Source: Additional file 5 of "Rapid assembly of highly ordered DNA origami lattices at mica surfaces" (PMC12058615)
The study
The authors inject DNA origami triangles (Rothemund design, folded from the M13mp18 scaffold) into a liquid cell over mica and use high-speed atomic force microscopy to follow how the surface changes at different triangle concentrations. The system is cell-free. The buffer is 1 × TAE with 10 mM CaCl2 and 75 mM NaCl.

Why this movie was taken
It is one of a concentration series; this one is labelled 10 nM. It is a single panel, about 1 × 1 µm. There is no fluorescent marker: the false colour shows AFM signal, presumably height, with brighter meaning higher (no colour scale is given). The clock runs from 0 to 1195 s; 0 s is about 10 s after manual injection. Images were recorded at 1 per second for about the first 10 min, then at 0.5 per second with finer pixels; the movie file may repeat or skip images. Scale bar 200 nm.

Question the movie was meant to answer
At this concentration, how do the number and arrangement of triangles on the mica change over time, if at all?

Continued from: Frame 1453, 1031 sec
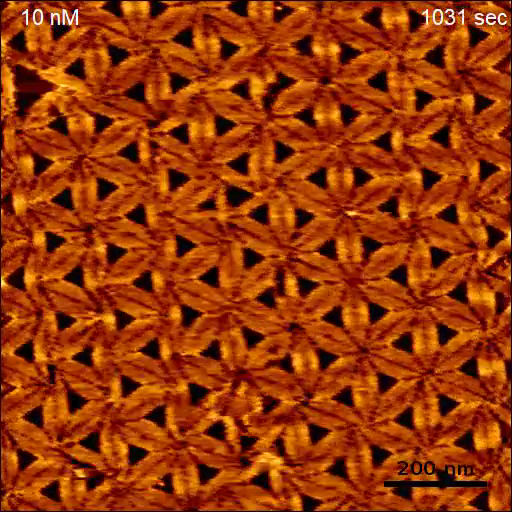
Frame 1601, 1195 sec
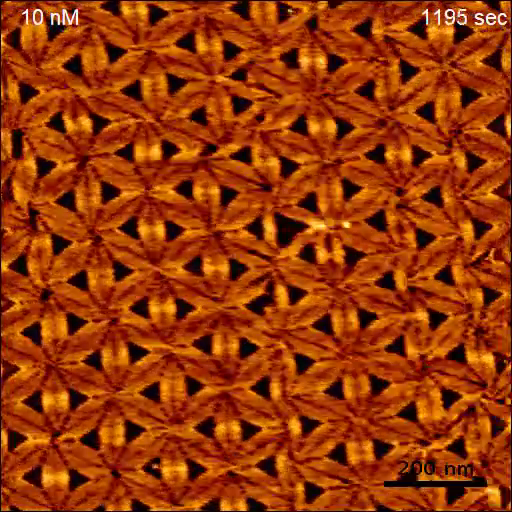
The staggered strips slide back into register, so the spread of stagger reported by 1031 s was a reversible excursion rather than a lasting trend. Over half of left-hand pairs are still more than 30 nm out at 1057 s, but only about one in eight at 1071 s, and alignment mostly holds to 1195 s. The switch coincides with a whole-triangle vacancy in the lower left at about 1060–1070 s, which may have given the strips room to move, although one coincidence cannot prove it. Half-side offsets remain in a lower-central column and near the right border, probably boundaries where neighbouring domains do not match. Loose edges and Na+-weakened anchoring probably make this sliding cheap, while corner contacts may favour full six-fold nodes.

Triangle density stays nearly constant. The upper-left vacancy is filled by 1057 s and the ragged lower-centre patch clears by 1085 s. Later vacancies, such as one at the upper right at about 1087–1094 s, are refilled, sometimes with neighbours left askew, and one beside raised material right of centre has just opened at about 1193 s. An irregular hole near the centre persists throughout, favouring a damaged triangle. Thus 10 nM fills the surface early, then sustains a lattice that keeps exchanging and shifting its triangles.

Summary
DNA origami triangles adsorb to mica through Ca2+ bridges that Na+ probably weakens, leaving them free to rotate and slide. Fewer than a dozen are discernible in the poorly tracked 0 s scan and about twenty at 1 s, on mostly bare mica. About 40 are present by 67 s and 60 or more by 89 s, when they swing about corner contacts, swap edge-facing partners and form small multi-corner nodes. Adsorption leaves only pockets of mica by 107 s and fills most of the large ones by 116 s. Crowding then probably favours close packing: by 154 s most triangles point alternately left and right, with about six corners per node. Contrast fails around 265–268 s, but the recovering lattice shows this was a lapse in tip tracking. To 1195 s density stays nearly constant while single triangles leave and are replaced within seconds, and rows slip out of register (800–889 s) and largely realign by 1071 s. The layer is therefore ordered but not frozen.

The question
At 10 nM, triangle number rises from about twenty at 1 s to 60 or more at 89 s. It reaches a plateau by 154 s, when about 112 triangle holes are resolved per field, with about 102–112 from then to 1195 s. Arrangement changes from scattered triangles and corner-linked chains (0 s), through irregular nodes (89 s), to a nearly closed lattice (154 s) that replaces lost triangles and shifts register (381, 1195 s). The movie answers clearly for this field. It only partly explains how: landing and lateral entry are rarely distinguishable, the source of replacements is unseen, and one movie cannot show concentration dependence.

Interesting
1. Rows slip by up to half a side and realign (800–1195 s). Edges may bind too loosely to lock register, while corners favour six-fold nodes. Sliding is fairly certain, since neighbouring pairs stay matched; the cause is not. Switches at 701, about 810 and 1060–1071 s coincide with gaps or vacancies nearby, which may free the rows. Other work forms hexagonal lattices from triangles without blunt ends (PMC9853508), so stacking may not be needed. Test by varying Na+/Ca2+ and blocking end stacking with poly-T corner overhangs.

2. Openings beside bright bars are whole-triangle vacancies, not lifted arms: only one arm's width (about 27–31 nm) separates the opening from neighbouring holes, usually on all three sides, against two arms (about 56 nm) normally. Most last under 10 s, the longest about 17 s, and some seem to hop to an adjoining site (411–413 s). The loss and refilling are well supported; the source of replacements and the tip's role are not. Test by rinsing away free triangles, adding height-marked ones, and varying tip force.

3. Throughout the field, lattice triangles share one orientation, with one side roughly perpendicular to the scan lines. The 6, 8 and 12 nM movies settle within a few degrees of the same direction, which chance nucleation or randomly mounted mica would not readily give. Tip sweeping is therefore a likely contributor, unless the mica was always mounted alike. Test by rotating the scan or the mica and imaging previously unscanned areas.

